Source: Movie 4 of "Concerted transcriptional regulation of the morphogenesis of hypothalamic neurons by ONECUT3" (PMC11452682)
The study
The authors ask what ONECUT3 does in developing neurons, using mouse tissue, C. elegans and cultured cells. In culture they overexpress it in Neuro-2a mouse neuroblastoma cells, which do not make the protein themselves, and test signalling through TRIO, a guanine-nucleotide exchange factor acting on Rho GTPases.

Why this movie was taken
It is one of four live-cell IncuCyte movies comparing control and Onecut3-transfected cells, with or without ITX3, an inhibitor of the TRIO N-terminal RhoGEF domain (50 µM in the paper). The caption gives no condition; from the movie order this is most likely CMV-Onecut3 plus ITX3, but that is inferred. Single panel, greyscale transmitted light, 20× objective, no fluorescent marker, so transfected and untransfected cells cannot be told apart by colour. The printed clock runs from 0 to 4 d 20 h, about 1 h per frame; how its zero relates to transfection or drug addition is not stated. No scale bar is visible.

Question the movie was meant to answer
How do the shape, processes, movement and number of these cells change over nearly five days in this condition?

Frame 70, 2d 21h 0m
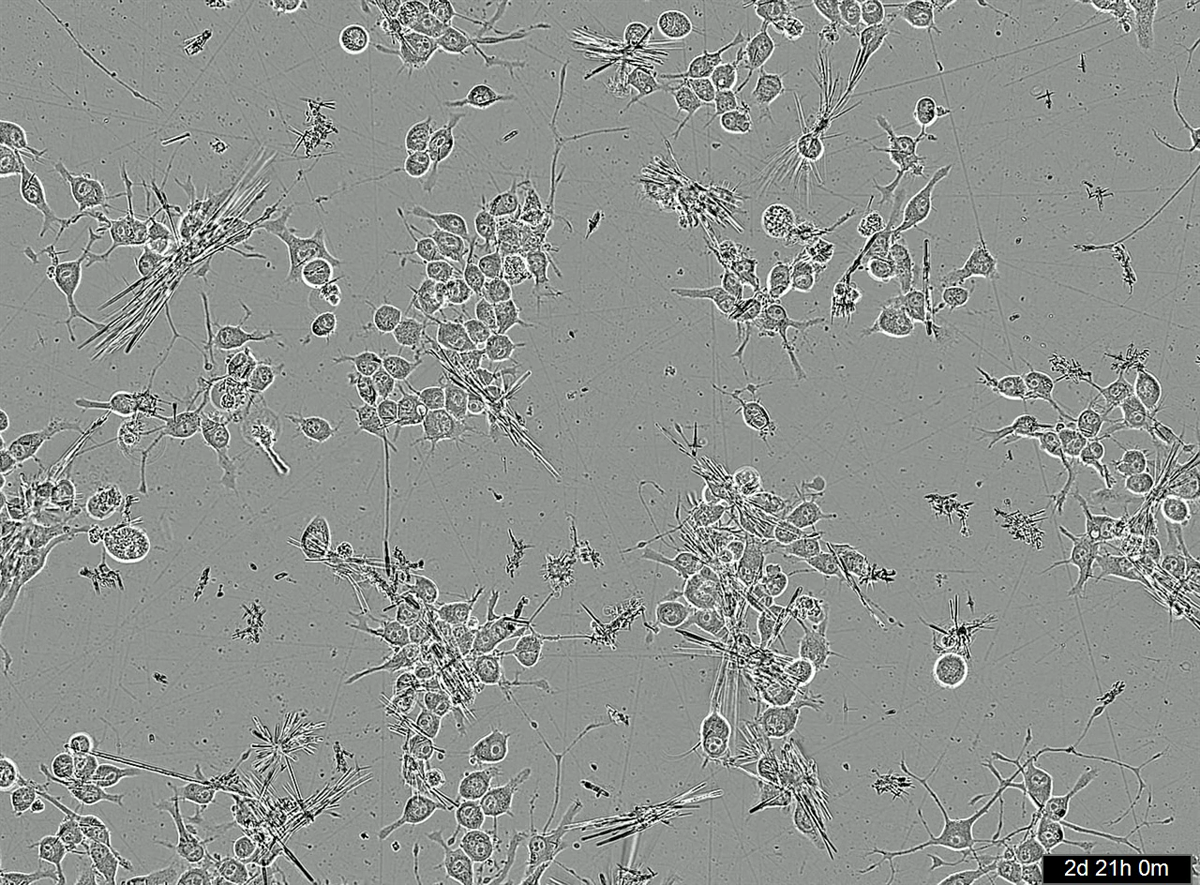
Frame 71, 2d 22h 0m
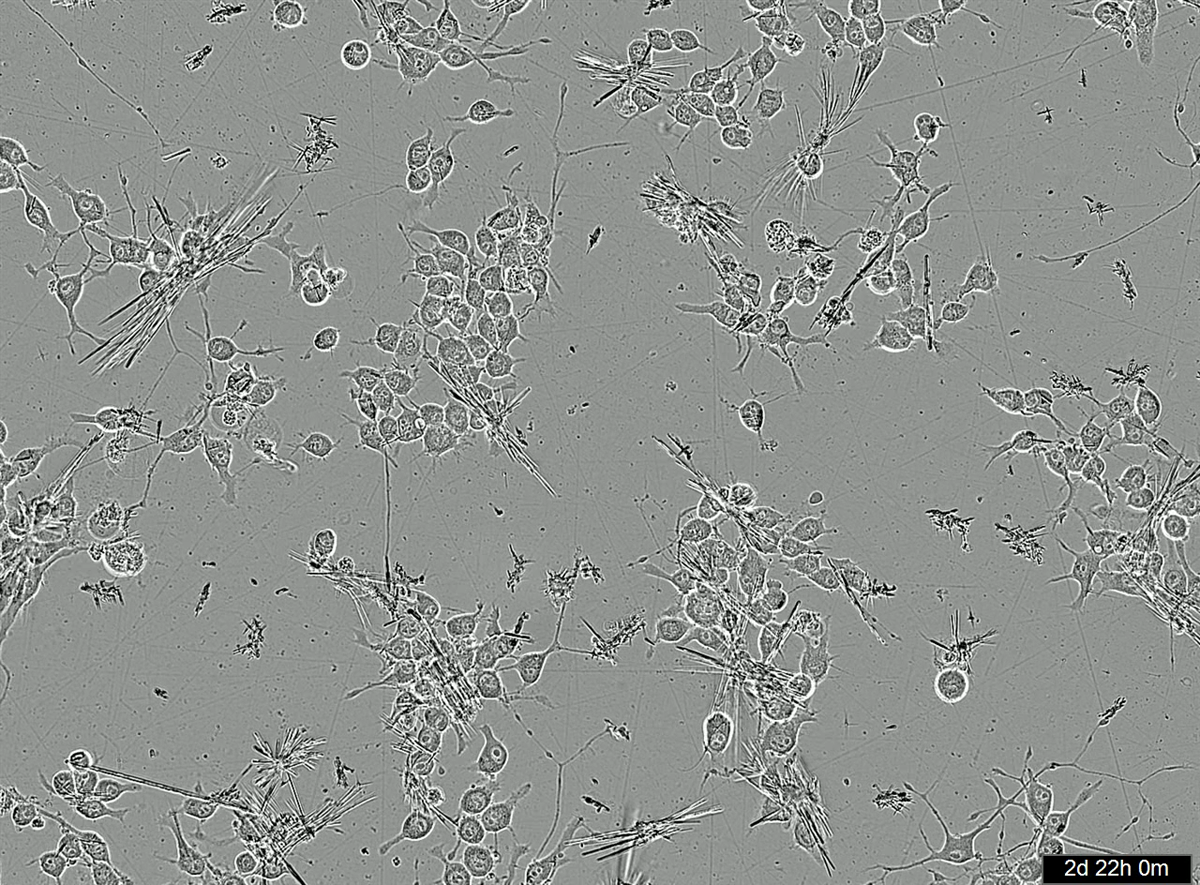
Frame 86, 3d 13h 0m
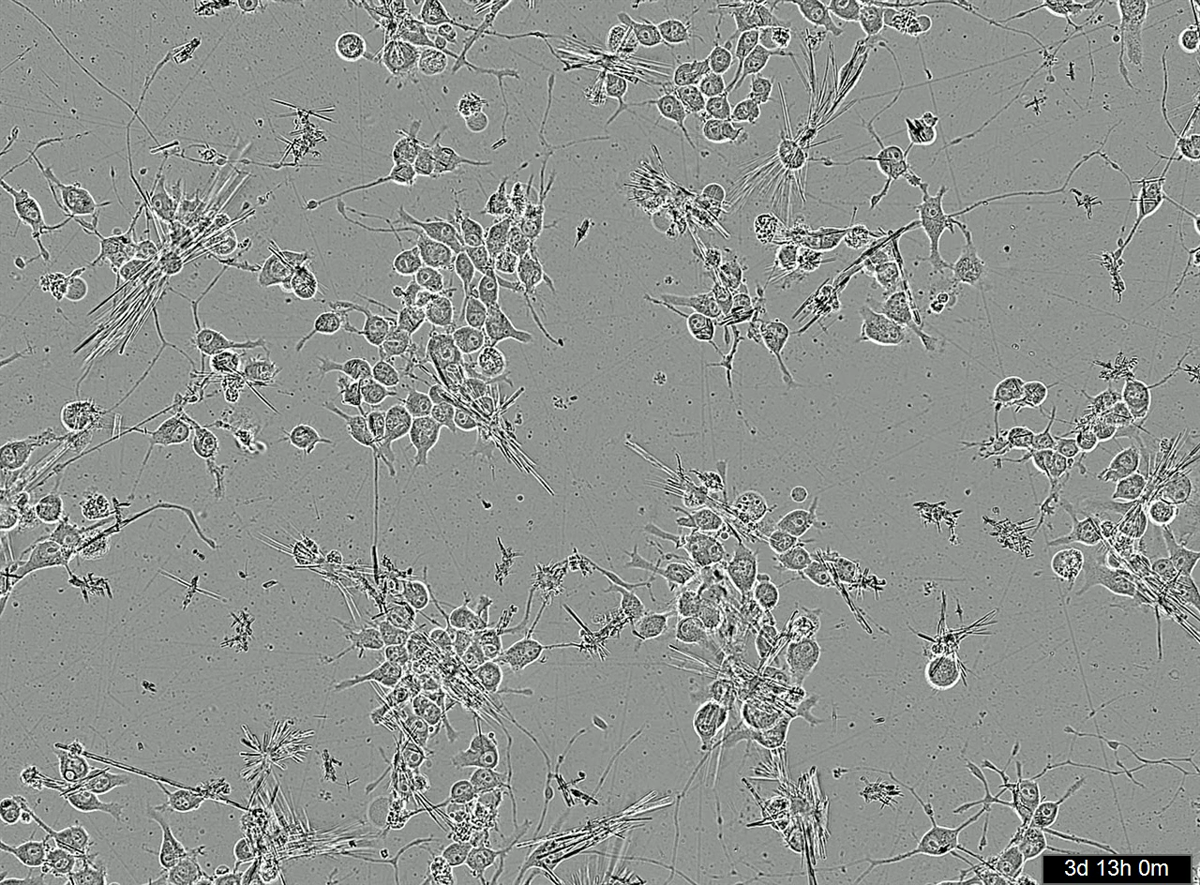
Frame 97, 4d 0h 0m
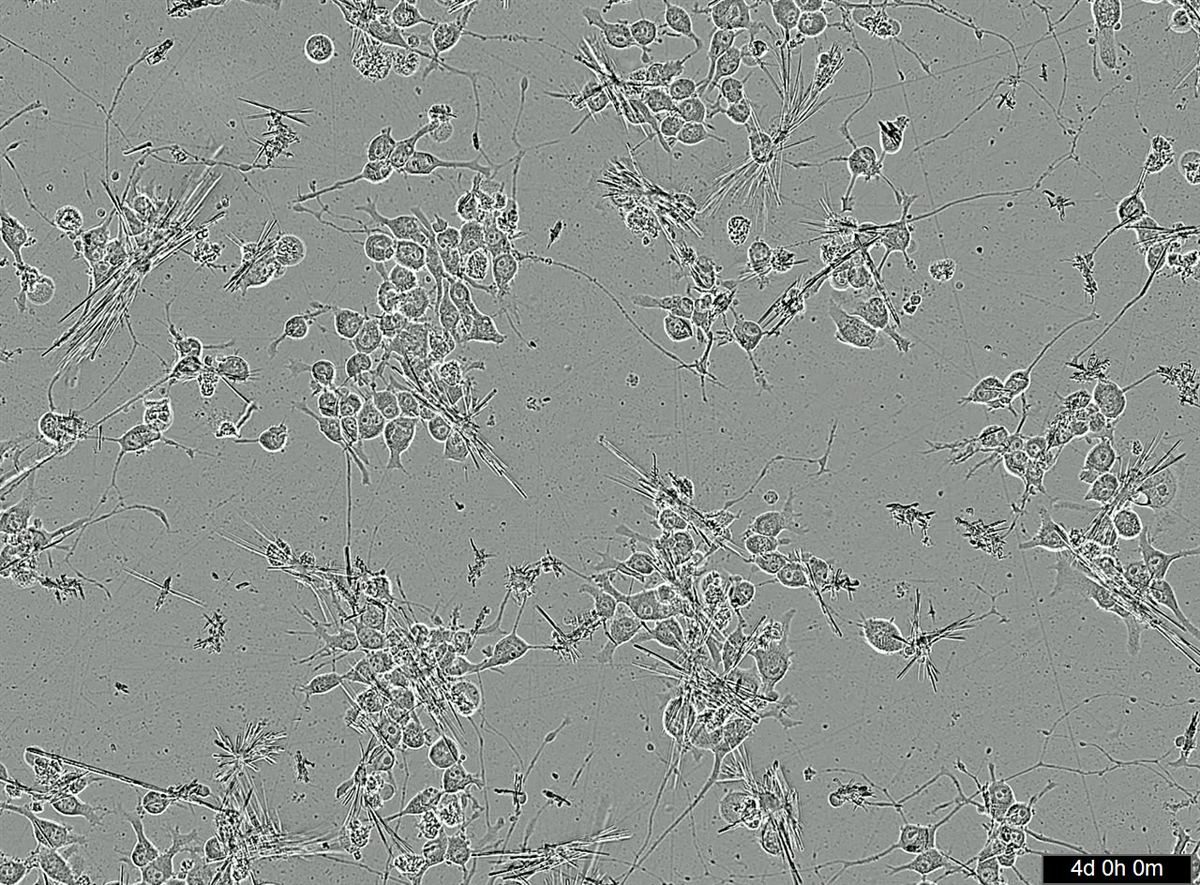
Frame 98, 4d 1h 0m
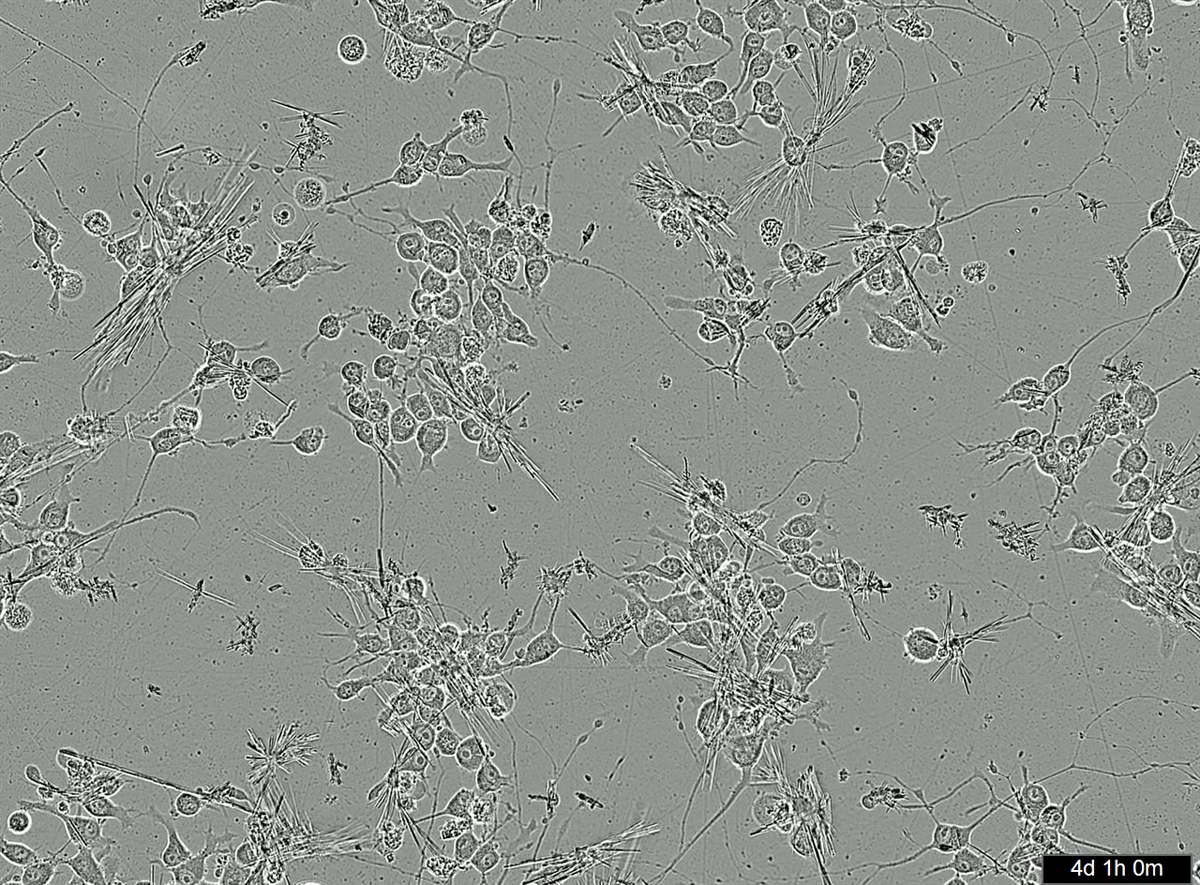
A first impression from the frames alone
Apparent second wave of needle growth around day 3, long after the first precipitation. Seen: most bare-substrate crystals form in the first day and then look nearly unchanged. From about 2d 22h to 3d 16h, a compact crystal on open substrate gains long straight needles (short at frame 77, long by frame 80). The star crystal's arms look longer by frame 90. A long rod becomes prominent in the upper-right group, and needles project from a cell that had none obvious at frames 54-60. Inference: if the needles are ITX3, supersaturation returned late through redosing, evaporation, pH change or release from dying cells. Dissolved inhibitor would then not simply decline, and late shape changes could not be read at constant dose. The notes treat precipitation mainly as an early event.

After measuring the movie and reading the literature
Two old loose crystals sprout needles late
In one movie of cells most likely treated with an inhibitor, 2 of about 30 loose crystals grew long new needles around days 2.7 to 3 after lying nearly unchanged for a day or more, which is real late growth but not a shown second wave across the well, and its cause is untested.

Two of about 30 hand-marked loose crystals in Movie 4 grew long needles in place after frame 60; one was measured. The measured crystal forms in the first half day, stays compact through frame 70, buds at 71-72, and its needles lengthen from the 20 px detection floor to 50 px at frame 79, about 81 px at 90 and about 95 px by 104, then stop. It keeps its place relative to two neighbours, so this is growth, not settling. The second begins at 64-66, judged by eye, and already had short spikes by frame 44.

The reader's shared start at day 3 does not hold: only 1 of the 4 named sites begins at frame 71. The star comes from a cell that already held crystals at 44-56 and lengthens without a step. The flattened cell has a needle at 54 and 60. The upper-right rod is long by 71.

Neighbours are mostly, not wholly, static. From frame 66 to 114 two tracked crystals change by 2% and 5% while the sprouting one gains 149%; two others gain 27% and 32%, one because the new needle enters its box and one from a tiny base. Slow growth elsewhere is therefore possible.

Movie 2, the other crystal-containing well, shows needles growing on a cell, but no clear in-place sprouting on bare plastic; its new star and needle appear whole. Movies 1 and 3 show no needles in four sampled frames each. That fits ITX3 as the solid, which remains inference.

What causes the restart is untested. A cell-free drug well, polarised light and supernatant measurement are needed and cannot be done here. Residual supersaturation with site-by-site restart is my preferred reading, at 0.55. A well-wide rise is at 0.25: all four movies jump at frames 21-24 and 47-49 but not at 60-91, which argues against plate handling then but not against evaporation. Cell contact or debris preceded both bare cases, but one touched crystal did not respond, so this is a weak lead.

The useful message is a caution for this one movie: crystals are still growing on day 3, so the dissolved dose need not equal 50 µM or be constant. Whether dose rose, fell or mattered to cell shape was not measured. Fig. 6e shows needle-like objects without comment, and the searched text and supplements do not mention crystals. Drug precipitation is a familiar problem, so the interest is modest.

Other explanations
1) Well-wide rise in supersaturation (redosing, evaporation, pH, temperature, release from dying cells): about 0.25. For: two bare crystals start within 5-8 h, cell-borne needles also grow then, B and D rise slightly. Against: F1 and F2 barely change, cell-borne starts are earlier. All four movies share large stage jumps at frames 21-24, 47-49 and 117 and only smaller jitter at 60-91, so plate handling then is unlikely; evaporation or additions without plate movement are not tested. 2) Polymorph change or dissolving crystals feeding needles: about 0.15. A's compact body does not visibly shrink, but at least two marked crystals vanish by frame 82, cause unchecked. 3) Settling or rotation: about 0.03 for the measured case; it does explain Movie 2's star at 60-62 and probably its needle at 82-85, which appear whole. 4) Steady growth since day 1: refuted for the measured crystal; fits the star after ~54 and the bottom bundle growing from frame 26. 5) Neurites or focus artefact: about 0.02; straight, fixed lines lasting 40 frames.

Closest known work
Nearest opened: PMC9405324 (passages), ITX3 on leukaemia cells; same compound, no precipitate in the passages returned. Left as new against it: a time course of needle growth in a well that is probably ITX3-treated, on 2 loose crystals. Abstracts only, not opened: PMC13210260 (secondary nucleation on preformed potassium dihydrogen phosphate needles in gel; same kind of event, no cells), PMC3469554 and PMC5811454 (clofazimine crystal-like inclusions in macrophages), PMC9589979 (algae aiding calcium carbonate growth), PMC10966923 (inhibitor dose altered by oil overlay). No ITX3 crystal report was found in ten searches of open papers, which is weak evidence of absence.

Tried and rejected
Whole-frame registration was misled by moving cells and hit search limits; static-crystal tracking replaced it. Tracks of the star, H and I failed in early frames, so early history there is by eye. Whole-field area cannot separate crystal from cell. 'Neighbours silent' was dropped: B and D rise 27-32%, partly contaminated. Pixel size is unknown, so lengths are in pixels. Identity as ITX3 rests only on needles in Movies 2 and 4 and not in the four sampled frames of Movies 1 and 3; the condition order is itself inferred.

